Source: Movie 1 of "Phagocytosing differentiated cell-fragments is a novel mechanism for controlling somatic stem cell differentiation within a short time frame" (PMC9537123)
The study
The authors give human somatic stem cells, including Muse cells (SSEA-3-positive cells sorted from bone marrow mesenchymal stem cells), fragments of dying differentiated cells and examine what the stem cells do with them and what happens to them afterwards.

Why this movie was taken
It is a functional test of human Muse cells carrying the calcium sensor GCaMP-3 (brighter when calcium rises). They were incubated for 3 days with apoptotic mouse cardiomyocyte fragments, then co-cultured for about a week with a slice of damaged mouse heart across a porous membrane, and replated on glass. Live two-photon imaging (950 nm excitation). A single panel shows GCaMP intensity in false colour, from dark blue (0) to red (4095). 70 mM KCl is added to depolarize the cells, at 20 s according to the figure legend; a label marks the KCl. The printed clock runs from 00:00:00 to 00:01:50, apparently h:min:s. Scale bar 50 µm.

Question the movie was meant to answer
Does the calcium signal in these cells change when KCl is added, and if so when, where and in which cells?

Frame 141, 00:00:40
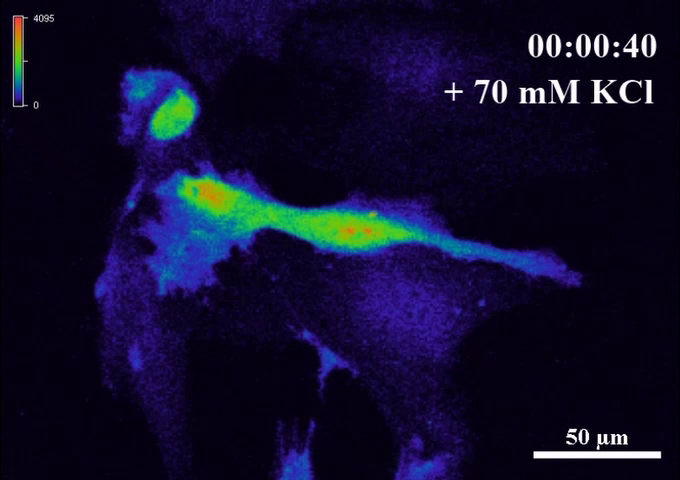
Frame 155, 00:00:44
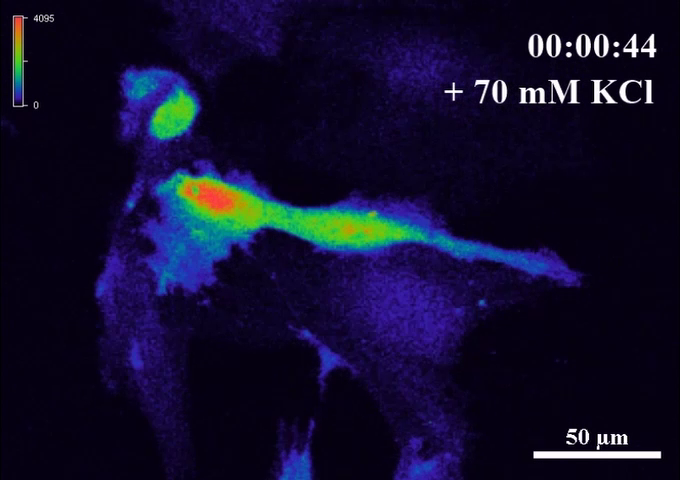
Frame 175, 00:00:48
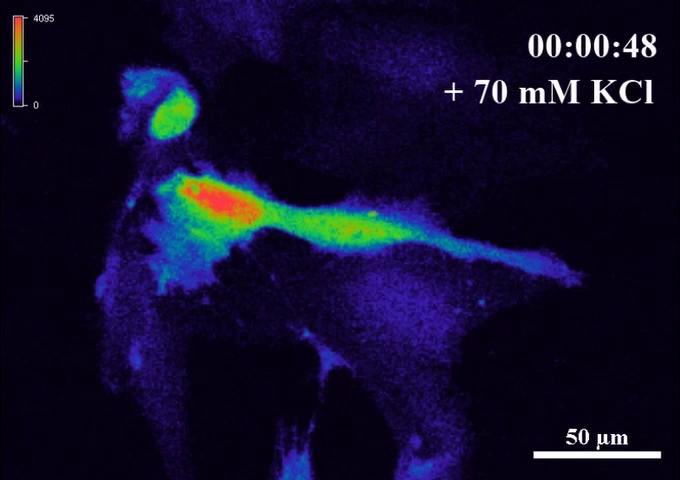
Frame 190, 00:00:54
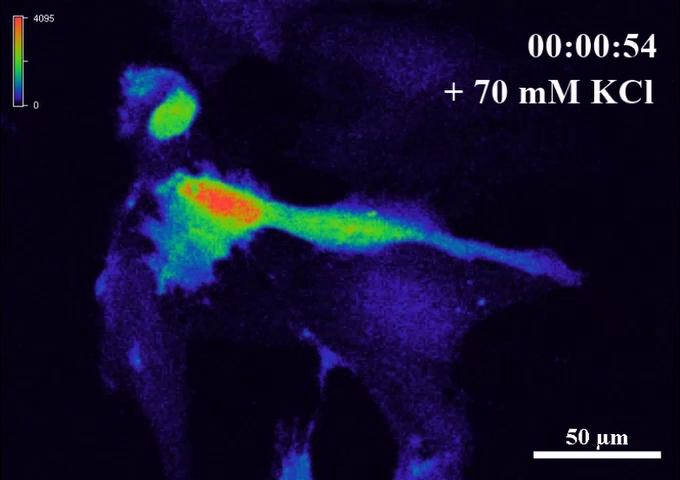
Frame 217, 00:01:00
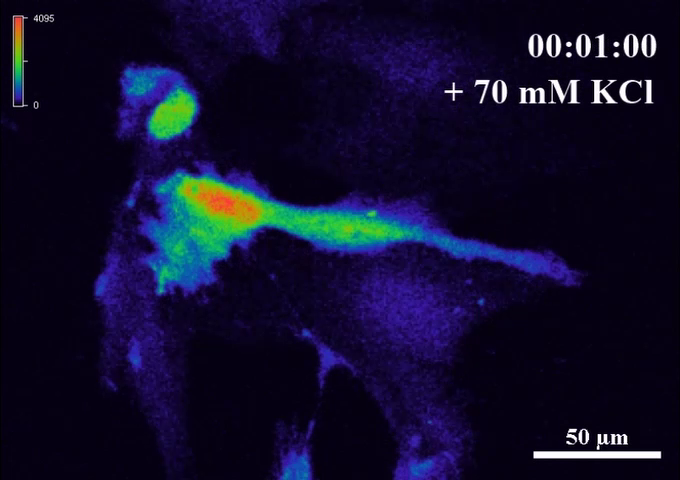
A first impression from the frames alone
Calcium spreads late from the body into the sheet but does not pass the neck. Seen: the body passes the spindle's middle after about 40 s and peaks at 46-50 s. The sheet peaks at 56-58 s and its far corner at about 64 s. The sharp step at the neck stays until the end, although both sides were equally bright before KCl. Estimated from the scale bar, body to corner is about 40 µm, so the delay corresponds to roughly 2-3 µm/s. From established knowledge, that is slow for a regenerative calcium wave and plausible for buffered diffusion in sensor-loaded cytoplasm. Inference: diffusion that reaches the sheet 40 µm away but cannot cross 5 µm of neck implies a real barrier. Two overlapping cells fit best. A binucleate or recently fused cell with two differently equipped territories would be more surprising and is not excluded. Neither thick region shows a dark nucleus that would settle the number of cells.

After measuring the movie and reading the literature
Slow calcium front stops at a hidden border
In one spindle-shaped outline in one movie, added potassium first brightens both parts together, then a second, slow calcium rise (about 2-4 µm per second) fills only the broad left part and stops at the narrow neck, probably because two touching cells look like one, though no cell border was labelled.

What cannot be tested comes first: this file has no membrane or nuclear label and no z-stack, so the number of cells in the outline is inferred; and it is one outline in one field with one KCl addition, with no other movie to repeat it.

What is seen is firm. When KCl arrives, left body, sheet, neck, spindle middle and corner rise together to four or five times baseline, and two faint neighbours rise with them. At about 38 s the picture splits. A second rise begins at the upper edge of the left body, takes it to about 14 times baseline, and moves down through the sheet, reaching the far corner at about 57-64 s. Right of the neck nothing further happens, and the spindle middle is already falling. The step at the neck is present on 12 of 12 lines in all 32 images from 48 s on, though neither the baseline nor the 36-38 s image shows it. It is 4-6 µm wide at first and slightly wider later.

I infer two cells sharing one outline, at about 75%. A rise that crosses 40 µm of sheet yet leaves a step a few µm wide for a minute suggests a barrier. Equal baseline, equal early kinetics and the slight late blurring speak for one cell; separate neighbours share the early timing, so that point is weak. A single cell with an arrested rise, or a binucleate one, is not excluded.

The front's mechanism is open. On one origin and one threshold it looked like a constant-speed wave of 2.1 µm/s. That did not hold: half-maximum timing prefers constant speed for 19 of 24 origins, but earlier thresholds prefer distance squared, the diffusion pattern, for 24 of 24, and the local speed falls from about 4 to 2 µm/s. The undiminished plateau and the failure of linear diffusion to match the far sheet point the other way. The first reader's diffusion reading is therefore neither shown nor refuted.

The paper plots one trace (Fig 1E). My pooled trace matches its shape, not its fold change, while its parts peak at 38 s and 56 s. If the authors pooled as I did, the later part of their rise is a second event in one territory. Spread of calcium inside human MSCs is already described, and calcium stopping at a cell border is ordinary; what is left is a single, clean example.

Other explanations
1. One cell with a rise arrested at the neck (about 13%). For: continuous outline, equal F0, equal phase 1, slight late widening of the step; abortive waves are known. Against: free diffusion should blur the step far more in a minute.

2. Binucleate or recently fused cell with two territories (about 4%). Against: the same diffusion argument. The paper's FISH found no human-mouse fusion in over 4500 cells, but it used Hepa1 cells and did not test human-human fusion.

3. Focus, thickness or drift (about 5%). For: a 1-2 µm shift near KCl, and no z-stack. Against: most precedes phase 2, and the rise travels in order through the left side only.

4. The bright ellipse is a nucleus filling late (about 3%). Against: about 35 x 12 µm, and the sheet outside it also reaches F/F0 of about 10.

Front within the left territory, slow regenerative wave against passive diffusion of a calcium load: about 50:50. Against diffusion: a linear model needed D of 45 µm²/s and reached the last bin at 49.5 s, not 57.4 s. Against the wave: the front slows (about 4 to 2 µm/s), early-threshold timing prefers distance squared for 24 of 24 origins, an origin-free fit preferred it too (r2 0.966 v 0.952), and an equal-amplitude wave fits worse than either diffusion model (0.72 v 0.63). A saturable-buffer model nearly matched timing (55.8 s), with too-sharp rises.

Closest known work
Nearest opened: PMC4203723. In human MSCs under stretch, a local calcium elevation propagates to the distal part of the cell, like spontaneous oscillations. Same kind of cell and intracellular spread. Left as new: only the KCl stimulus, the slow speed and the sharp stop at a border inside one apparent outline, in one example.
PMC9537123 (source, passages read): same data, one trace.
PMC4300085 (opened): propagating and abortive IP3-receptor waves; quotes 5-14 µm/s in activating eggs and 15-40 µm/s in other cells. Ours is slower (2-4 µm/s).
PMC5397732 (opened): MSC calcium spikes after electric pulses, from entry plus store release; no wave passage found.
PMC4978975 (abstract opening only): KCl-evoked waves that cross between smooth muscle cells.

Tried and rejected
Thickness or sensor amount as cause of the step: F/F0 cancels both. Drift: measured, mostly before phase 2. Gain or laser change: the non-responding oval stays near 0.47-0.52. Automatic origin search picked thin edge pixels at the far right and failed. My own claim of a constant-speed wave, from one hot-spot origin and one threshold, did not survive other thresholds and origins and is withdrawn. Near-saturated body pixels were left out of the sheet speed in a check, but local speeds before about 45 s in a check include them. Ten searches, eight on calcium waves, borders or KCl in MSCs and other cells and two on Muse or cardiac-like cells, found no direct match.

